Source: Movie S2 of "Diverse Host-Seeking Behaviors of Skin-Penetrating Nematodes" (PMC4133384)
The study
The authors examine how infective juveniles (IJs, the developmentally arrested third larval stage that infects hosts) of the human parasite Strongyloides stercoralis move and respond to sensory cues, and compare them with other parasitic nematodes.

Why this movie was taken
It is part of the tests of crawling before and after mechanical stimulation. It shows one Str. stercoralis IJ (UPD strain, passaged in gerbils) on the agar of a chemotaxis plate, filmed with a digital camera on a stereomicroscope. There is one panel, with no fluorescent marker; the worm appears dark on a pale round field. In the protocol, IJs acclimate for 10 min, baseline movement is recorded for about 15 s, the plate lid is removed, the IJ is gently agitated with a worm pick, and recording continues for about 30 s. The movie may be only part of such a recording. No clock or scale bar is visible in the first and last frames, and the paper does not identify the other dark marks.

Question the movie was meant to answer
How does the IJ move before and after it is touched, and does its crawling change?

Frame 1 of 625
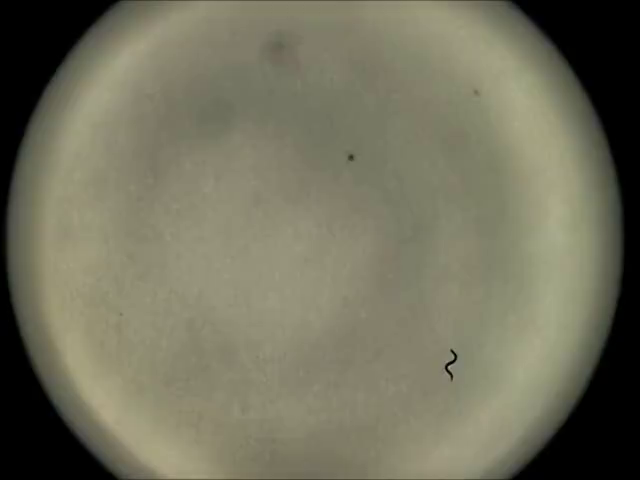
The animal is a single *Str. stercoralis* infective juvenile, a developmentally arrested third-stage larva that does not feed and must reach a host's skin on stored reserves. It crawls with body-wall muscle: dorsal and ventral muscles contract alternately against a pressurised body cavity and elastic cuticle, and motor neurons pass each bend along the body. On agar the larva lies on its side, held by a thin water film, so these bends sweep in the plane of the surface and push backward to drive it forward. In *C. elegans*, touch neurons feed command interneurons that select forward or backward crawling; a similar circuit probably serves here, though this movie cannot show neurons.

The experiment asks whether gentle agitation with a pick changes the crawling of an acclimated larva, as a host-seeker might respond to a disturbance that signals a host.

The larva now holds a smooth S-shaped wave of roughly one and a half cycles, the posture of a crawling worm rather than a straight, resting or coiled one. One frame cannot prove movement or direction, although the finer end, pointing away from the field's centre, is probably the tail. No pick is in view, so this is presumably the unstimulated baseline.

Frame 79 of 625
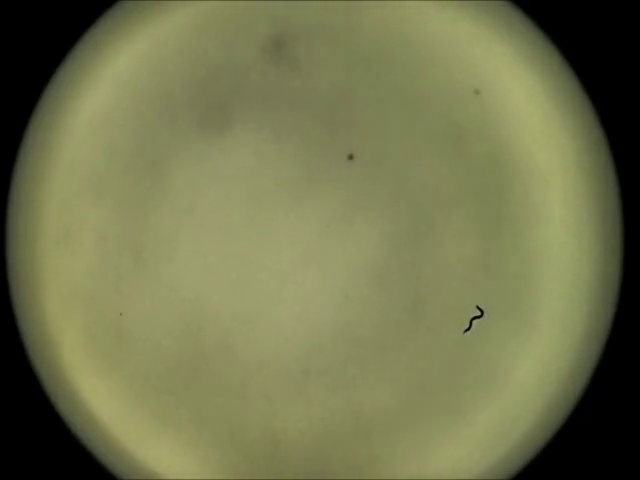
The larva is crawling forward spontaneously. It has advanced about one and a third body lengths with its finer end trailing throughout, which supports the earlier guess that this end is the tail. Progress is fairly even, with no visible pause or reversal, so forward drive seems sustained.

The leading end swings from side to side while the body keeps its S-shaped wave. Probably each head bend is passed tailward as alternating dorsal and ventral contractions, with stretch feedback helping to carry it along, as in *C. elegans*. The thin water film and agar resist sideways slip more than lengthwise sliding, so the bends become forward thrust.

The path veers gently, probably because the bends are slightly unequal on the two sides. No pick has appeared, so this is unprovoked movement: the acclimated larva is already spending reserves on travel, as expected of a parasite that searches actively, although one animal on agar cannot establish its host-seeking strategy.

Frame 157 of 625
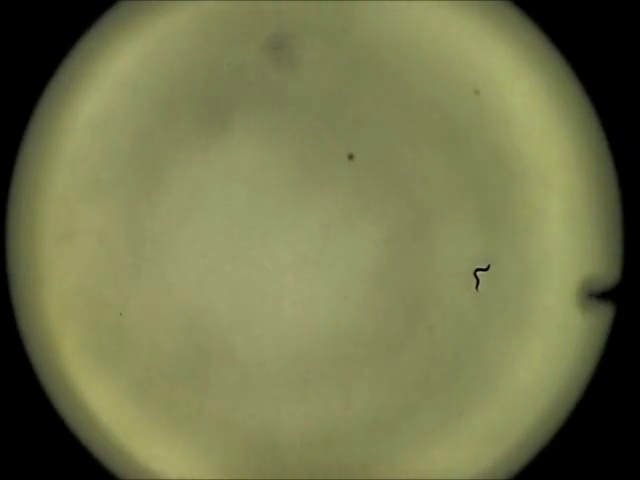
The larva keeps crawling forward under its own drive and advances a little over one more body length, tail trailing and with no visible reversal. Its course is not constant: early on it steers by a few tens of degrees, then runs nearly straight at the slowest pace so far, so forward drive and heading already fluctuate without touch. Near the end, the head bends deeply to one side and the front of the body follows, giving a sharp hook while the rear still points along the old path. One muscle side is presumably contracting more strongly in the neck, steering the larva.

A blurred dark shape, presumably the out-of-focus worm pick, first appears at the field's edge just before this hook develops and then returns as a clearer tip, but it remains well over a body length away. The hook is therefore not a response to direct touch. It may be spontaneous steering; air movement, vibration, warmth or breath from handling the plate could also contribute, and the timing cannot separate these. The untouched baseline is thus continuous forward crawling with variable pace and occasional changes of heading.

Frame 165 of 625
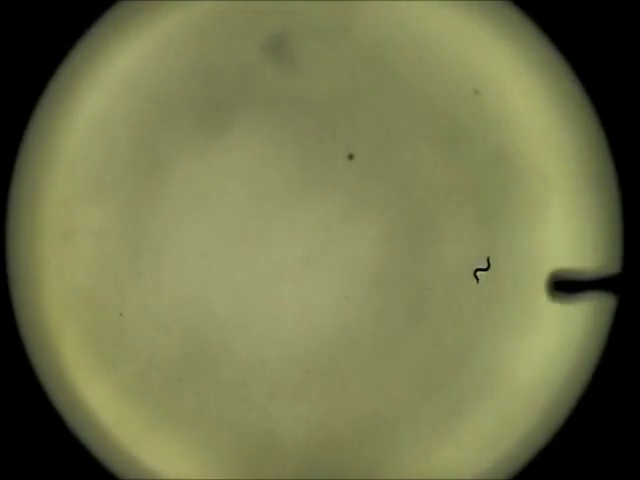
The larva keeps crawling forward, still untouched, and starts the opposite half of its bending cycle. The head, which had been bent to one side, curls back toward the old heading. The first bend now sits farther back along the body and the larva regains a full S, having advanced about a sixth of a body length with its tail following. Muscle on the opposite side of the neck is presumably now contracting while the earlier contraction passes tailward. The sharp hook was nevertheless a real steering bend: as the body follows through it, the larva's course lies some tens of degrees to the pick's side of the path it held before.

The pick has come much closer, but its tip remains more than a body length away. The larva does not reverse, freeze or obviously speed up, so any air movement or vibration from the approach evokes no clear escape response over this short interval. The turn toward the pick's side began while the pick was far off, and similar turns occurred before it appeared, so it is weak evidence of attraction. This is still pre-contact behaviour against which the touch response can be judged.

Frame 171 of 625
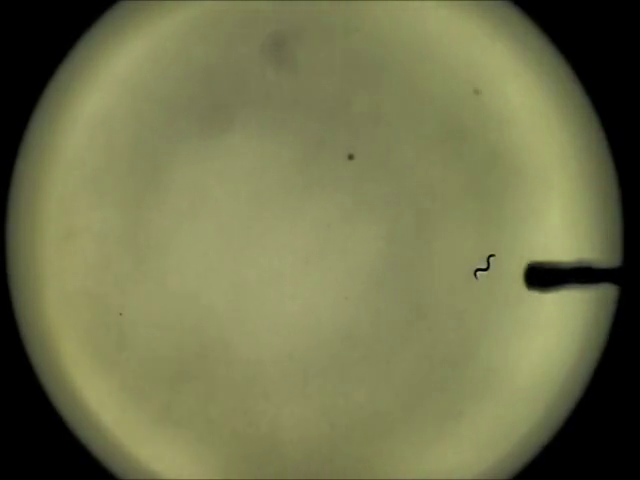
The larva is still crawling forward untouched, and its neck muscles have moved on to the next part of the bending cycle. The head, which pointed along the path, now curls over toward the pick's side, while the earlier bends sit slightly farther back and the tail follows along the body's track. The whole animal advances by only a small fraction of a body length, as expected over such a short interval.

The pick closes to about one body length from the head, and its edge sharpens, so the tip is probably being lowered toward the agar. The larva neither withdraws nor freezes. The head's swing toward the pick fits the regular side-to-side rhythm, so it need not be attraction; a single swing cannot rule out sensing of air movement or warmth. If *Str. stercoralis* has touch neurons like those of *C. elegans*, they have not yet been stimulated by contact, and the forward programme remains in control.

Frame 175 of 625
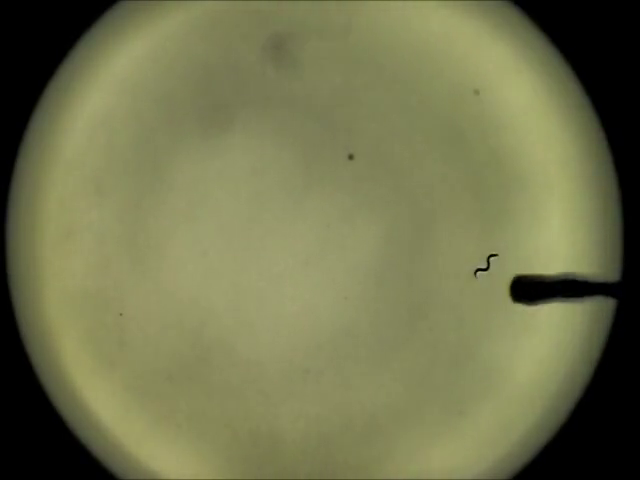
The larva is still crawling forward untouched, and its neck bend carries the head a little farther over toward the pick's side. The tail follows along the body's curve and the S-shaped wave is kept, so the same bending cycle continues, with muscle on that side of the neck presumably still shortened while the older bends pass tailward. The advance is a small fraction of a body length, too little to judge a change in speed.

The pick has closed to less than a body length and now lies diagonally ahead and to one side of the head, with clear agar between them. The larva shows no reversal, freezing or turn away, so whatever air movement or vibration the approach creates has not visibly interrupted forward crawling. A delayed response could still be missed in so few frames. Touch receptors in the body wall should not yet have been stimulated by direct contact.

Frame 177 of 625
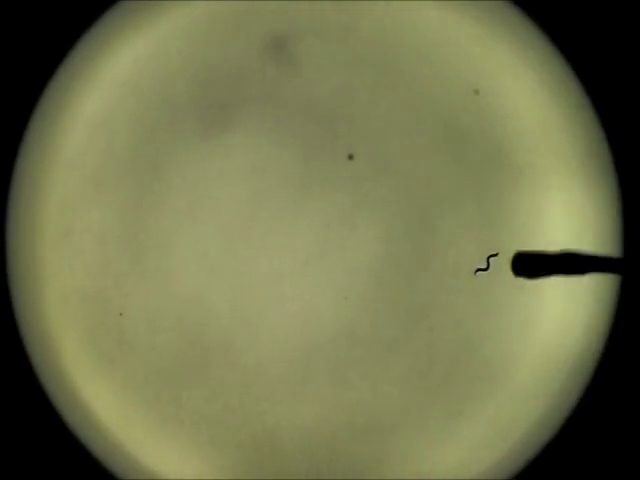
The larva, still untouched, begins the next half of its bending cycle. Its head, which had curled toward the pick's side, now swings back the other way, so muscle on the opposite side of the neck is presumably shortening while the earlier bend relaxes or passes tailward. The tail's hook flattens as the wave moves through it. The body barely advances, as expected over so few frames, and the S-shaped wave is kept.

The pick has moved across to lie almost directly ahead of the head, with a gap of about half a body length or less. The head's swing away from the pick's earlier side could be mistaken for avoidance, but it comes when the alternating rhythm predicts it and the rest of the body neither backs up nor stops. This also weakens any reading of the previous swing as attraction. Clear agar still separates worm and pick, so direct touch has not yet begun.

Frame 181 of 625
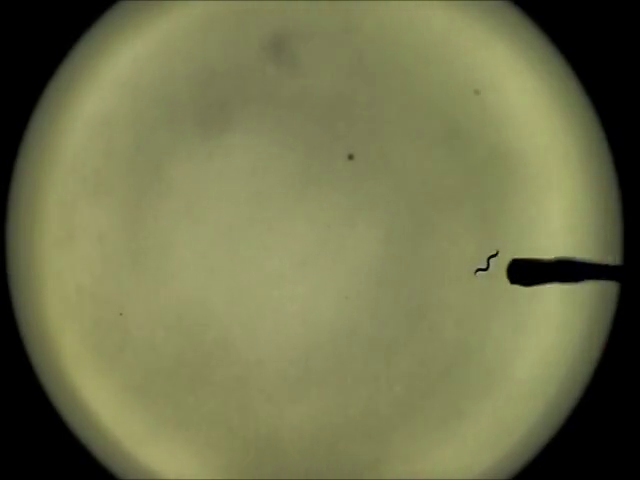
The larva, still untouched, carries on with the same half of its bending cycle. Its head swings slightly farther to the side it had begun to turn toward, straightening the small curl at its tip, so muscle on that side of the neck is probably still shortening. The rest of the S-shaped wave is almost unchanged and the tail has hardly moved. Any advance is too small to distinguish slight slowing from the normal pace of crawling over so few frames.

The pick has shifted from almost ahead of the head to one side of it and slightly nearer the body, but clear agar remains between them. The head now points away from the pick. This continues a swing already under way, and the pick's own shift adds to the separation in direction, so it is not good evidence of avoidance. No reversal or coiling appears, and mechanical stimulation by contact has yet to begin.

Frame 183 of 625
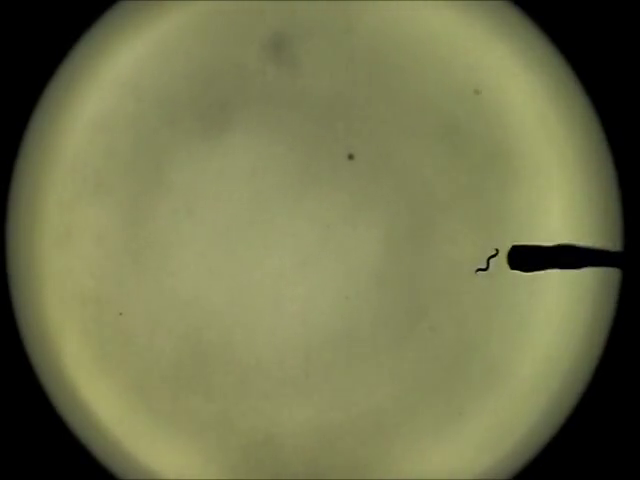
The larva, still untouched, deepens the head bend it was already making. Its head tip now curls over to the side away from the pick, presumably because muscle on that side of the neck is shortening further while the opposite side relaxes. The bends behind keep the S shape and the tail creeps forward along the body's track, so the forward wave is still running, though two frames are too few to judge its speed.

The pick has shifted back to lie beside the head, within about a third of a body length, with clear agar still between them. The tighter curl away from it could be an early withdrawal from air movement or vibration. However, it extends a swing that began earlier, and the body neither backs up nor stops, so the ordinary bending rhythm remains the simpler explanation. No contact response can be judged yet.

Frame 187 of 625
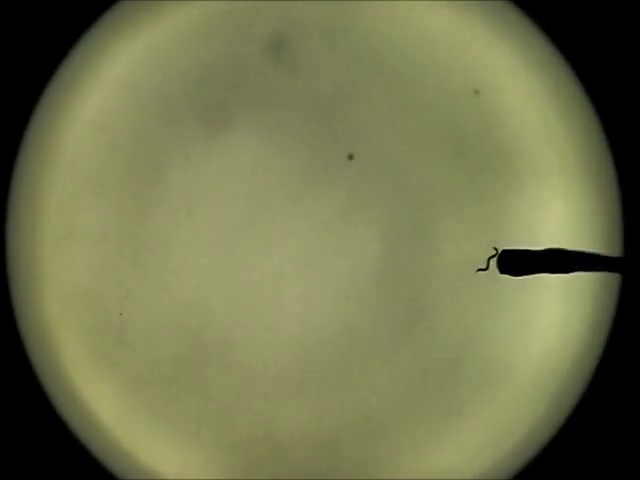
The larva's neck now meets the edge of the pick, so mechanical stimulation has probably begun, although a view from above cannot prove that the two touch at the same height. Contact is just behind the head tip, on the side facing the pick, where no clear agar remains. In *C. elegans*, touch to the nose or front of the body excites mechanosensory neurons that favour reversal, and a similar pathway may be engaged here.

The head tip has moved slightly farther from the pick and curls more clearly away from it. Muscle on the far side of the neck may be shortening further in the swing already under way, but a touch-evoked withdrawal or a passive push by the pick would look the same. Behind the neck, the S-shaped wave is nearly unchanged and the tail has crept forward slightly, so the body has not visibly reversed. Only the following movement can show whether touch changes the crawling programme.

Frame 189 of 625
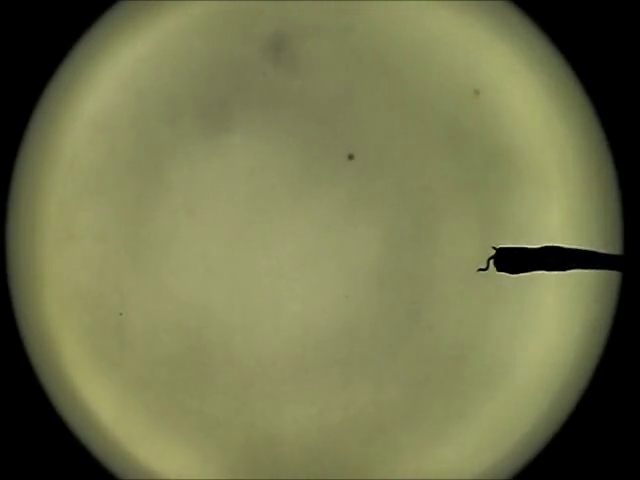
The larva is now being pressed or overlain by the pick along its neck and the front of its body, which makes mechanical stimulation more likely, although a view from above cannot show how much force reaches the cuticle. The pick has advanced over this region, leaving only the head tip projecting past its corner and the rear half of the body exposed. In *C. elegans*, touch neurons in the front of the body would favour backward crawling; an equivalent signal could be starting here, but no reversal is visible yet.

The tail stays almost in place, at most creeping forward, and the rear keeps its bends. The larva has therefore been neither pushed back as a whole nor made to straighten or coil. The pick did the moving, so the covered neck reflects its advance rather than an approach by the worm. With the front hidden, active bending there cannot be separated from passive displacement.

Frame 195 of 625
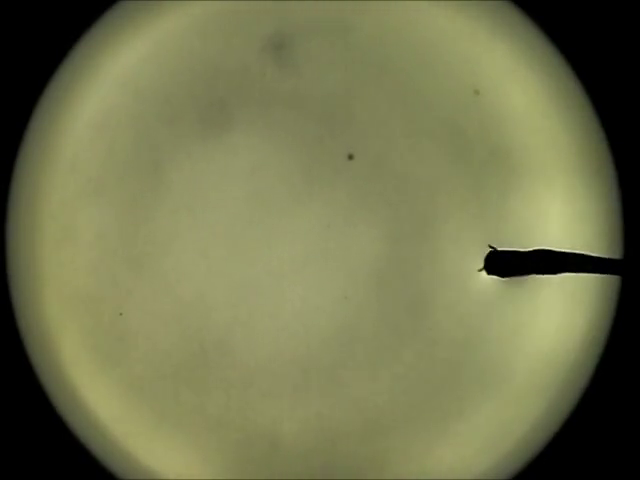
The larva is now almost certainly being mechanically stimulated. New bright and dark shading on the agar beside the pick suggests that the surface or its water film is being deformed, so the pick has reached the larva's level and is probably pressing on its body. The pick hardly moves at first, then slides tailward over the larva, leaving only the head tip and a short length of tail exposed. Stretch-sensitive channels in touch neurons could open under such a load, as in *C. elegans*, but pressure on both front and rear could send competing signals for backward and forward crawling.

The tail tip stays almost in place, at most creeping forward, so the larva has not backed up as a whole. The head tip shifts slightly in the direction the pick travels and projects a little more. Passive dragging explains this as well as an active withdrawal does, and the hidden mid-body cannot show whether the wave continues or has stopped.

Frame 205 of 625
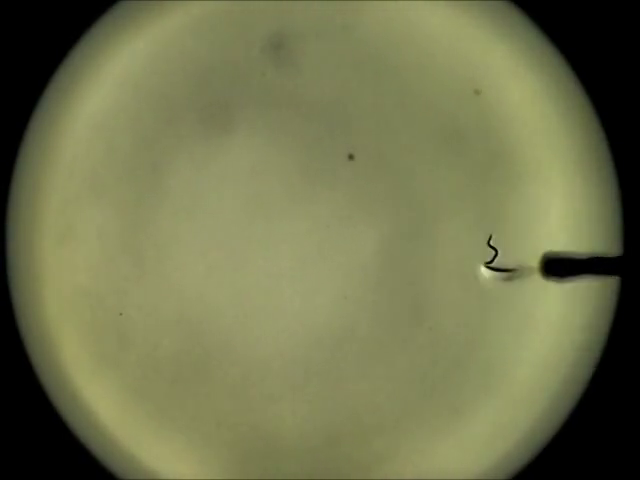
The larva has survived the mechanical stimulus and is still crawling forward, head first. The head tip that already projected beside the pick stays in view throughout: it curls, lengthens and pushes farther out while most of the body is still covered, and it never draws back. The tail slips in under the pick behind it, as it should if the whole body is moving forward. The pick meanwhile shifts mainly across this direction, then lifts and withdraws, so dragging alone does not easily explain the movement. Body-wall muscle is probably driving it, although release from pressure and elastic recoil could help.

In *C. elegans*, front-body touch favours reversal; here the forward programme has carried on under the load. The exposed larva holds compact, alternating bends, with no sign of paralysis or a limp, straight posture.

A bright-edged dent in the agar confirms firm pressing. The dark line running from the larva toward the pick is the dent's edge rather than hidden body, because the exposed larva already shows about its usual length. Sustained speed after touch cannot yet be judged.

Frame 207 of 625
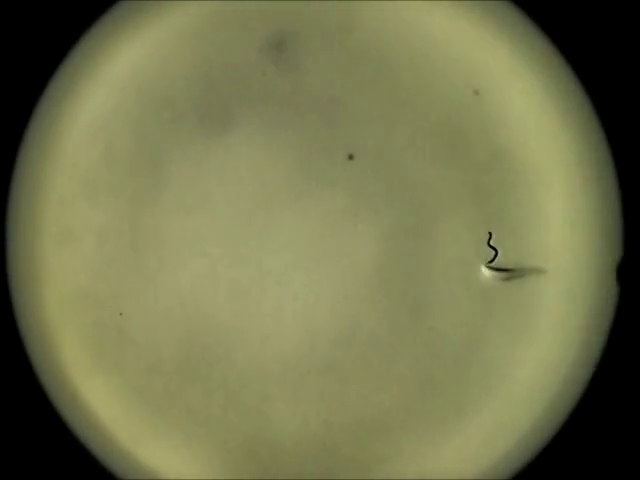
The larva keeps crawling on its own now that the pick is off it and nearly out of the field. Its head pushes slightly farther from the dent, and its tip starts to bend the opposite way, while the bends behind hold almost the same place on the agar. That is how a worm slides along its own wave, so muscle-driven propulsion explains it better than dragging or elastic recoil, although the step is small.

The alternating tip bend probably means that head motor circuits are still starting new waves after firm pressing. Because the leading end is the same head that stayed visible beside the pick, this is forward crawling rather than touch-evoked backing.

The dark line stays with the dent as the pick leaves, which strengthens its reading as a groove in the agar rather than body. This short interval shows no freezing or paralysis, but it cannot show whether speed has changed.

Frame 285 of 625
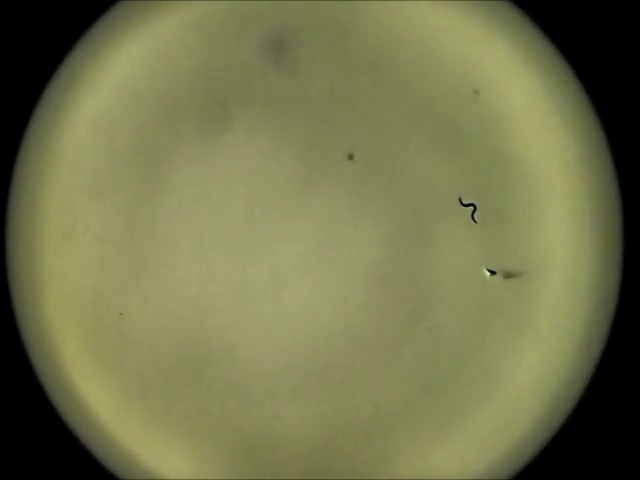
The larva has crawled clear of the dent head first and keeps travelling the same general way, a little over one body length in all, with no visible stop or reversal. Its head swings widely to alternate sides while the tapered tail follows in an S, and every bend passes from head to tail. Touch-evoked backing therefore played no visible part in its departure.

Its course now differs by roughly 65 degrees from the one it held just before contact, away from the side the pick came from. The new heading was already set as the larva came out from under the pick, so avoidance, passive displacement and ordinary steering are all possible. Relative to the straight run before the pre-contact hook, the difference is only about 30 degrees.

The advance is fairly even, and both its pace and its bending rhythm match those before touch. No immediate burst of speed is therefore evident. Command circuits for forward crawling probably kept control, and regular bends along the body suggest that pressing left muscle and cuticle working.

The freed larva leaves the dent and its shrinking dark line behind without visibly gaining length, so that line was deformed agar.

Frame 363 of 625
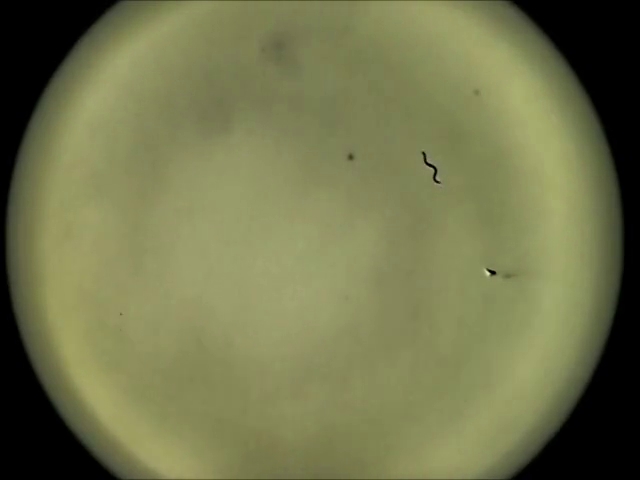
The larva is still crawling forward with no pick near it, and its pace is picking up modestly. It covers nearly one and a half body lengths, against about 1.1 to 1.3 over equal earlier spans, with the longest steps near the end. The finer end trails throughout.

Two changes contribute about equally. The bending cycle is about a tenth shorter than in the preceding interval, and each cycle carries the larva a little farther, just under half a body length. The head bends are also shallower and the body ends more stretched out than in the compact wave at the start, so less of the forward slide is spent on sideways weaving. Midway, the head bends deeply to one side, then swings across, and the body follows onto a slightly different heading, as in ordinary steering.

The gain could be delayed arousal after pressing, a smoother surface away from the dent, or normal variation. In *C. elegans*, aversive mechanical stimuli including lifting with a pick raise forward speed for up to about two minutes through neuropeptides from touch neurons [PMC6162336]; a similar mechanism is possible here, but the late onset and single animal leave it unproven. No pause or reversal appears.

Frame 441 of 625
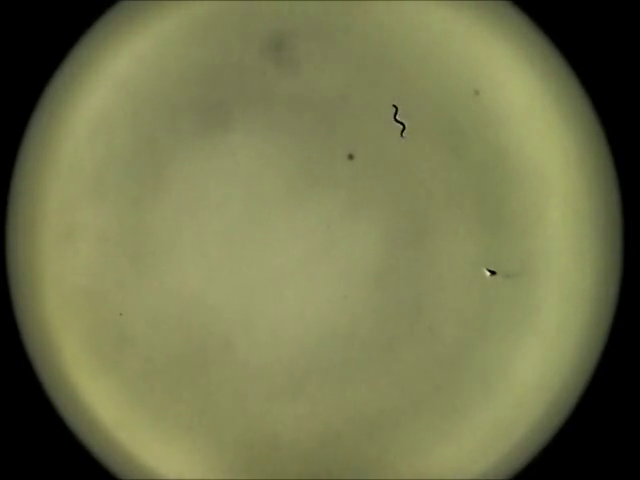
The larva keeps up its faster forward crawling, covering about one and a half body lengths again against about 1.1 to 1.3 over equal spans before touch. The gain is therefore modest, but it has now lasted two equal intervals without a pause or reversal, so a brief fluctuation is less likely. A lasting rise in forward drive after pressing would fit, but smoother agar or normal variation could still explain it.

The head swings regularly from one side of the path to the other, and the tail follows the body's track. Each full cycle carries the larva nearly half a body length, most of one body wave, so little thrust is probably lost to slipping.

Midway, one swing goes deeper and the body follows onto a somewhat different heading, presumably through stronger contraction on one side of the neck. The bends then become more compact without obvious slowing, so the stretched posture noted earlier cannot be the whole reason for the gain. Bending rate contributes: each cycle is about a tenth shorter than before touch.

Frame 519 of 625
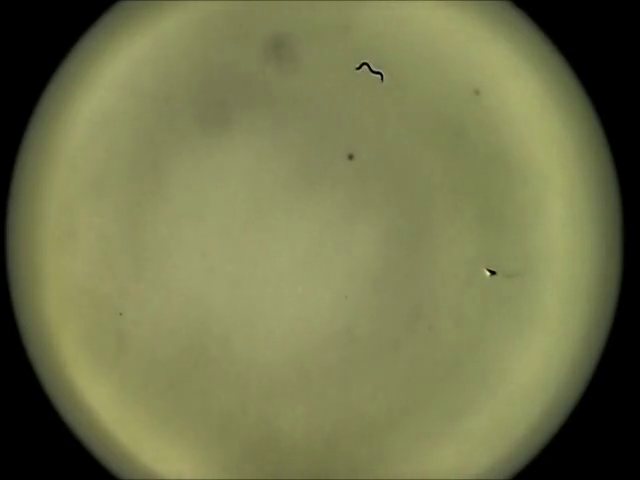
The larva keeps its raised forward drive while steering onto a new heading. It covers about one and a half body lengths again, with no pause or reversal, so the faster crawling has now lasted three equal intervals with the pick gone. Its bending cycle is now the shortest of any interval, so faster rhythm rather than longer strides sustains the pace. Such persistence would fit a prolonged state of arousal better than a brief reflex, although the gain began well after contact, and locally smoother agar or normal variation still cannot be excluded.

For the first half, the head swings fairly evenly and the course is nearly straight. The head then hooks deeply to one side, partly swings back, and bends the same way again. The body follows while the tail still curves along the old track. Like the early hook before contact, this reorients the larva by a few tens of degrees. Neck motor neurons are probably favouring one muscle side over successive bends while the tailward wave continues. Nothing visible prompts the turn, so it may be spontaneous search steering, although an unseen cue is possible.

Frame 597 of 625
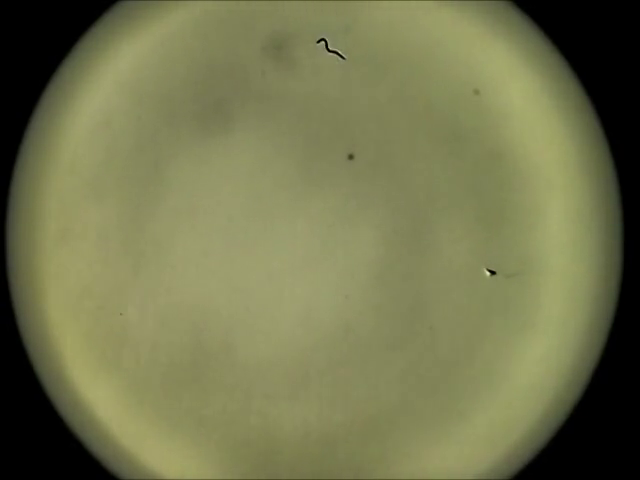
The larva has carried out its turn and is still crawling forward with no pick near it. Its whole body now follows the new course, which confirms that the successive same-sided head bends reoriented it. It covers a little under one and a fifth body lengths with no pause or reversal. That is clearly slower than the previous three intervals and back at the pace before touch, so any raised forward drive has subsided.

Both parts of the gain have reversed. The head alternates sides about three times, each bending cycle is again about as long as before touch, and each carries the larva about two fifths of a body length, slightly less than in the fast stretch. The turn itself may have cost some progress, but the pace is still low after the body has come round.

Near the end the front bends sharply while the rear is nearly straight. The bends made before this one were strong at the head but faded before reaching the tail, so the wave is being damped along the body, perhaps through weaker muscle drive or less stretch feedback behind the neck. One animal still cannot separate fading arousal from normal variation.

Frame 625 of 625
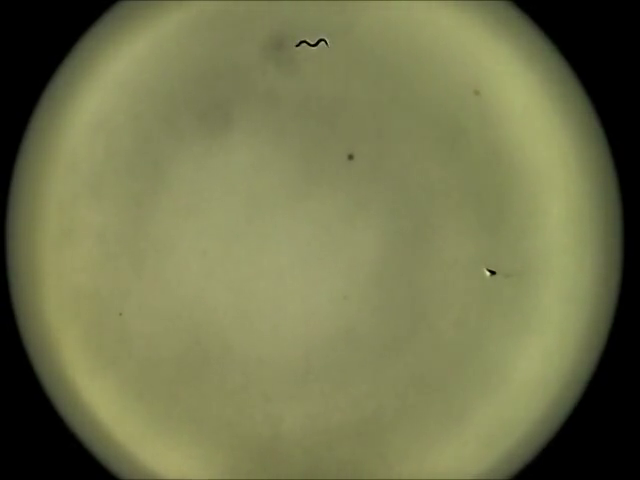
The larva ends the recording still crawling forward, and its muscle wave again runs strongly along the whole body. The sharp bend near the head stays almost fixed on the agar while the body slides through it, ending up near the tail at full depth. The weaker bends just before it had faded behind the neck, so the damping of the wave was brief and differed from one bend to the next.

That bend also steers the larva, whose body swings round by a few tens of degrees. The head completes roughly one full side-to-side cycle as the larva advances a little under half a body length. Scaled for the shorter interval, the pace lies between the pre-touch level and the fastest stretch, but a single cycle is too short to call a recovery.

Overall, this larva crawled before touch, showed no visible reversal or freezing afterward, travelled moderately faster for a while after a delay, and then slowed again to about its original pace. Transient arousal is plausible, but one animal without an untouched control cannot establish it.

